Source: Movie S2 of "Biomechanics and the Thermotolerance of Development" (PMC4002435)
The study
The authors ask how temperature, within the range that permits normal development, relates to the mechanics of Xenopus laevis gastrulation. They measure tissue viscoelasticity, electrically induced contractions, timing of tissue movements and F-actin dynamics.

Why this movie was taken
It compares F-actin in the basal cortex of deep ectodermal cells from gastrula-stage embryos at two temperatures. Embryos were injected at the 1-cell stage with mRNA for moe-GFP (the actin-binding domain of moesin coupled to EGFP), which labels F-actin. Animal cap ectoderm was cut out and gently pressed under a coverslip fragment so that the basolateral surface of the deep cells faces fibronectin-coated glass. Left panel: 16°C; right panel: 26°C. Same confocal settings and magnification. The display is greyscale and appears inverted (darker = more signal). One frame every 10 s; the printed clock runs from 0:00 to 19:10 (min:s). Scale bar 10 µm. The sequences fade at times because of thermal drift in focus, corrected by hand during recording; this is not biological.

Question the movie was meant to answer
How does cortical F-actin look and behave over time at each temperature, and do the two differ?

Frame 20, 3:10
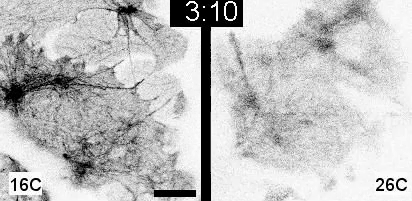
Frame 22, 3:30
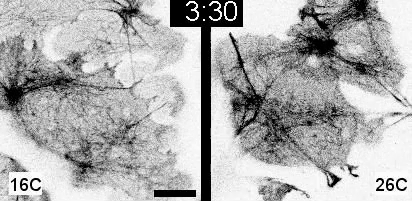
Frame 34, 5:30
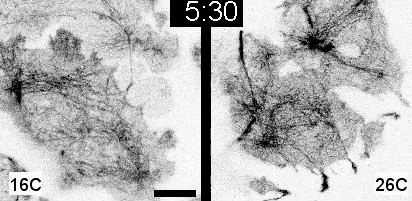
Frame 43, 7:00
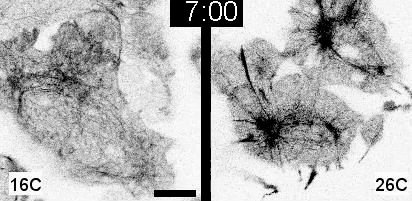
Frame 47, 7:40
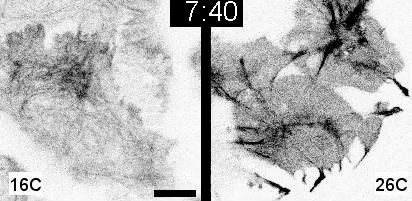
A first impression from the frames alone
The cold cortex rebuilds a focus at about the same inner site roughly every five minutes. Seen in frames: a dense focus or aster forms at nearly the same place near 3:10, 8:40, 13:40 and 18:40, with looser bundles, spreading mesh or a small dot between. The intervals, judged by eye, are about 5 to 5.5 minutes. This is much slower than the 80 to 100 s single pulse at 3:50 to 5:30, so it would be a second, slower rhythm. Inference: a slow cycle of contraction and recovery may be tied to this site, for example through local Rho, adhesion maturation or a limiting actin pool. Four events in one cell cannot prove a rhythm, and focus drift changes the apparent peaks.

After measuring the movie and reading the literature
Actin knots revisit one spot, without proven rhythm
In one cooled frog-embryo cell, dense actin knots appeared four times within a few micrometres of the same inner spot, but the apparent five-minute rhythm appears or vanishes with the way brightness is corrected, so a slow clock is not shown.

The deciding tests are out of reach: one cell with four events cannot establish a rhythm, and no myosin, Rho or adhesion label exists to test a cause. What follows concerns moe-GFP density in one 16C cell.

Deep ectodermal cells of the frog gastrula condense basal cortical actin into asters lasting a minute or several. Dense foci are visible in 4 of 4 named episodes, near 3:00, 8:30, 13:20 and 18:40, within about 2.3 um rms of each other. That is tighter than random times give (p = 0.036), but the times were picked by eye. Visual intervals are even, with p from 0.006 to 0.07 depending on the refractory time assumed.

The measured density does not keep that regularity. It shows three peaks and a truncated rise, and the 5.2-min autocorrelation is -0.2, +0.1 or +0.3 depending only on the reference. Fine-mesh division, the reader's own test, abolishes it, whereas a planted rhythm gives 0.59. The most favourable version has p = 0.07 over free lags, and 9% of other sites match it. The first peak straddles a loss of focus.

A second dense place lies at the cell's edge. I first read the two as alternating; a matched-noise test did not support this (p = 0.11 to 0.27), and both are dense in 2 of 4 episodes and 16 of 45 inner-dense frames. The edge does follow the inner place by about 4 min under mesh normalisation (p = 0.002 or below), but not under panel (p = 0.11) or in raw signal (p = 0.51). Foci also arrive differently: the first spreads from the edge, and the edge focus at 11:20 gathers from two branches. A lobe clearly precedes the focus in 2 of 4. Flow did not separate transport from reassembly. The 26C panel has persistently dense places but no shared period. The only other movie has no actin label.

The source paper plots durations of these contractions, up to about 320 s near 17C, without intervals or recurrence in the passages read; its supplement has no actin content. The same group later reported asters lasting minutes, some stable at bundled matrix. Minute-scale Rho pulses and protrusion cycles are known in other adherent cells.

I conclude that a known kind of aster revisited one place in one cell. A second, slower rhythm is not supported. Longer focus-locked recordings of many cells would decide.

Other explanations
1. Slow local oscillator of about 5 min: about 0.08. For: four visually even intervals; annulus ACF 0.3. Against: negative with mesh normalisation; AR(1) p = 0.07 over free lags; three complete peaks only; 9% of other sites equal it.
2. Inner and edge sites exchanging material or competing for a shared pool: about 0.1. For: edge density follows inner by about 4 min, r = 0.82-0.90 with mesh-based normalisation, AR(1) p = 0.002 or below. Against: r = 0.61, p = 0.11 with panel normalisation; raw r = 0.28, p = 0.51; zero-lag anticorrelation not significant (-0.44, p = 0.11; -0.23, p = 0.25-0.27) and +0.27 in raw data; co-dense in 2 of 4 episodes. The lag was chosen after inspection and rests mainly on one sequence, 8:30 to 11:40.
3. Lobe extension followed by focus: about 0.15, may coexist with the best explanation. Clear in 2 of 4 (lobe density 0.55 at 3:00 to 1.26 at 7:00 before the second; lobe 16:20-18:10 before the fourth). Against: no comparable lobe before the first, fingers simultaneous with the third, and lobe density has a second rise, 1.21 at 10:00, with no inner focus after it.
4. Focus drift alone: about 0.05. It distorts the first peak, but filament arrangement changes and foci survive normalisation.

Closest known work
Nearest: PMC6171965 (opened), same group: Xenopus asters, including basal cortex of animal cap on fibronectin, 'form and persist for a few minutes before dissipating', and can be stable 'at sites of bundled extracellular matrix'. Same structure and preparation. Left as new: only four returns to one place in one cell at 16C, without a shown rhythm. 
PMC11378911 (opened): endothelial protrusions average 4.2 min, with excitable Rho in retractions; similar time scale, different cell and Rho measured. 
PMC7710677 (opened): Rho-myosin pulses and oscillations in small fixed regions of adherent U2OS cells, with Rho and myosin probes. 
PMC4759631 (opened): periodic basal actomyosin in fly follicle cells. 
PMC4656187 (abstract only): amnioserosa myosin pulses, periods 1.5-6 min. The earlier Xenopus punctuated-contraction paper was not found in the open set.

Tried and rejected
Alternation of two sites, my first reading, was tested and withdrawn. A circular-shift p of 0 for the anticorrelation was too lenient: AR(1) gives 0.11. A single focus sliding to the edge was dropped because the late focus comes from two branches. Also tried: mesh, panel and annulus normalisation at three radii, other-site scan, random-event nulls, planted rhythm. The paper's 150% criterion merges the ridge into one 19-min object under 3-D labelling, so it could not count pulses. Corner-debris registration gave shifts under 3 px, a weak landmark, so cell movement and site movement are not separated.

